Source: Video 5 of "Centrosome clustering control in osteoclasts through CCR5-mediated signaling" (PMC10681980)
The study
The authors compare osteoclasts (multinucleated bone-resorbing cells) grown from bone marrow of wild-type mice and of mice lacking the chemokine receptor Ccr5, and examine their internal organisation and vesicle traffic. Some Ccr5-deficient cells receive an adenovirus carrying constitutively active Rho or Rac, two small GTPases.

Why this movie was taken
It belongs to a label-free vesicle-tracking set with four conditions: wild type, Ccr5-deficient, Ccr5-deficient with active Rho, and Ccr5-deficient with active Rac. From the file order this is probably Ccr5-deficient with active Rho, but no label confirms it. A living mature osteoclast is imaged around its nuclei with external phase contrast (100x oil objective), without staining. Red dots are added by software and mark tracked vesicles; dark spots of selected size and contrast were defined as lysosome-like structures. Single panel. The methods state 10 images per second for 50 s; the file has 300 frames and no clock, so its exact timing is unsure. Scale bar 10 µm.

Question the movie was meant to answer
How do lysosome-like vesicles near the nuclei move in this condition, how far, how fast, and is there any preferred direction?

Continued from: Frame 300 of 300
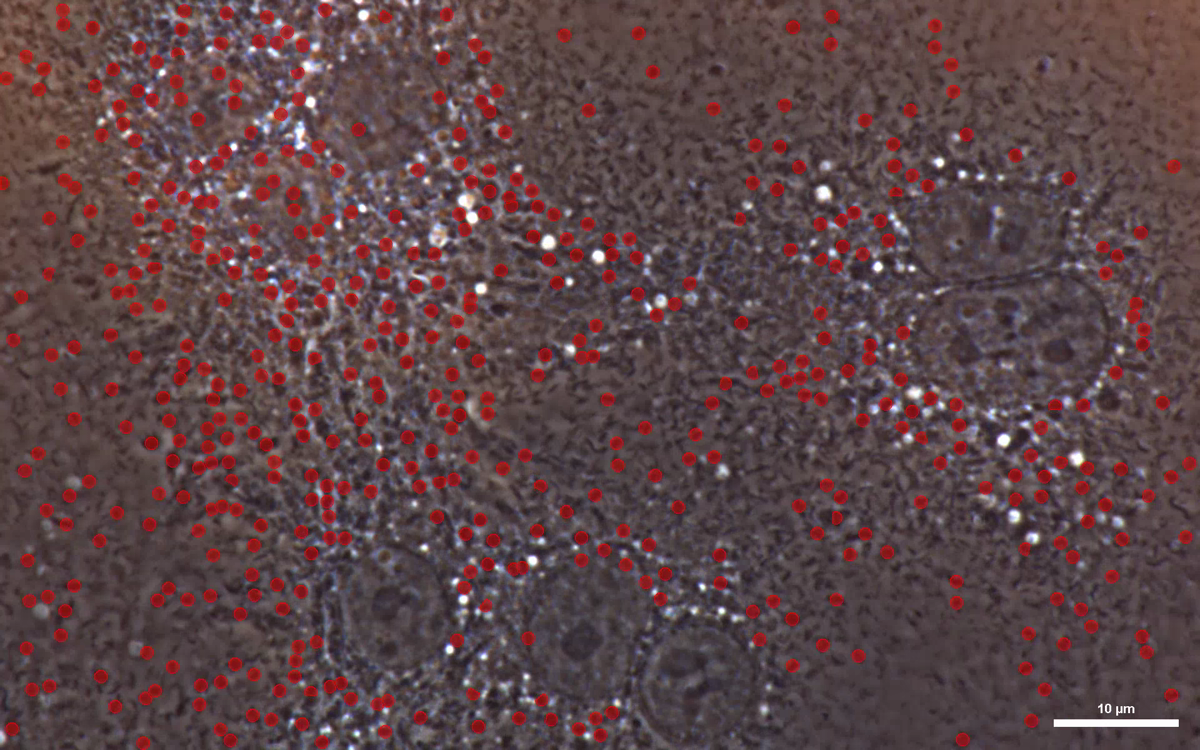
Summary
An osteoclast's fused nuclei share one cytoplasm. Its lysosome-related vesicles can supply acid and proteases for resorption, usually using microtubule motors and actin anchors. Here, dense lysosome-like vesicles crowd the cytoplasm between nuclear groups and rim the nuclei. Most keep their neighbours but wander slowly; their spread keeps growing like a random walk, about a thousandfold slower than in water, so they are hindered rather than locked in a fixed cage.

On top of this, the cytoplasm deforms. Refractile granules in the band creep about 1–1.5 µm toward the crowded cytoplasm, and the row of three nuclei and the crowded cytoplasm approach each other by a few tenths of a micrometre. A few organelles move more purposefully: a refractile granule (frames 56–86) and later a dark vesicle (frames 180–212) each slide about 1.2 µm along the same edge of the end nucleus, and a vesicle and granule beside the band travel together by 0.7–0.9 µm (frames 229–267).

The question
Largely answered for this cell. Tracked vesicles move a median of about 0.36 µm overall; three quarters stay below 0.5 µm and the largest reaches 1.3 µm. At 10 frames/s the file lasts 30 s, which is likely because another movie of the set has the expected 500 frames. Typical net speed is then about 0.01 µm/s, and short slides reach 0.2–0.4 µm/s. There is no cell-wide preference toward or away from the nuclei, only regional drifts: the central band toward the crowded cytoplasm, the paired nuclei and the vesicles beyond them the other way.

Measured alike over 300 frames, with local drift removed, the other three cells of the set are similarly slow (median about 0.18–0.24 µm, against 0.23 µm here). One of them, probably the active-Rac cell, shows a tracked vesicle travelling more than 4 µm, so such travel can be recorded; none appears here. One cell per condition, without confirmed labels, cannot show a Rho effect or identify the motors.

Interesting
First, opposing regional drifts suggest that the cytoplasm is under strain, perhaps from actomyosin. The band's creep runs against an edge granule that moves about 0.7–0.8 µm the opposite way. I am fairly sure of the motion but unsure of its cause. Displacement mapping with labelled actin and microtubules, before and after blebbistatin or nocodazole, would test it.

Second, two different organelles, neither marked by the tracker, take the same short path along one nucleus about 12 s apart. This could be a microtubule or actin track at the nuclear envelope. The motion is clear; the track is a guess. Labelled tubulin with a lysosome dye would help, as would tracking of unmarked spots.

Third, rounded areas with fewer granules inside the crowded cytoplasm, similar in size to the clear nuclei, may be additional nuclei partly hidden by organelles. If so, vesicles there are perinuclear too, and direction measured from only the five clear nuclei would mislead. My confidence is moderate to low; live Hoechst staining with a focal stack would settle it.

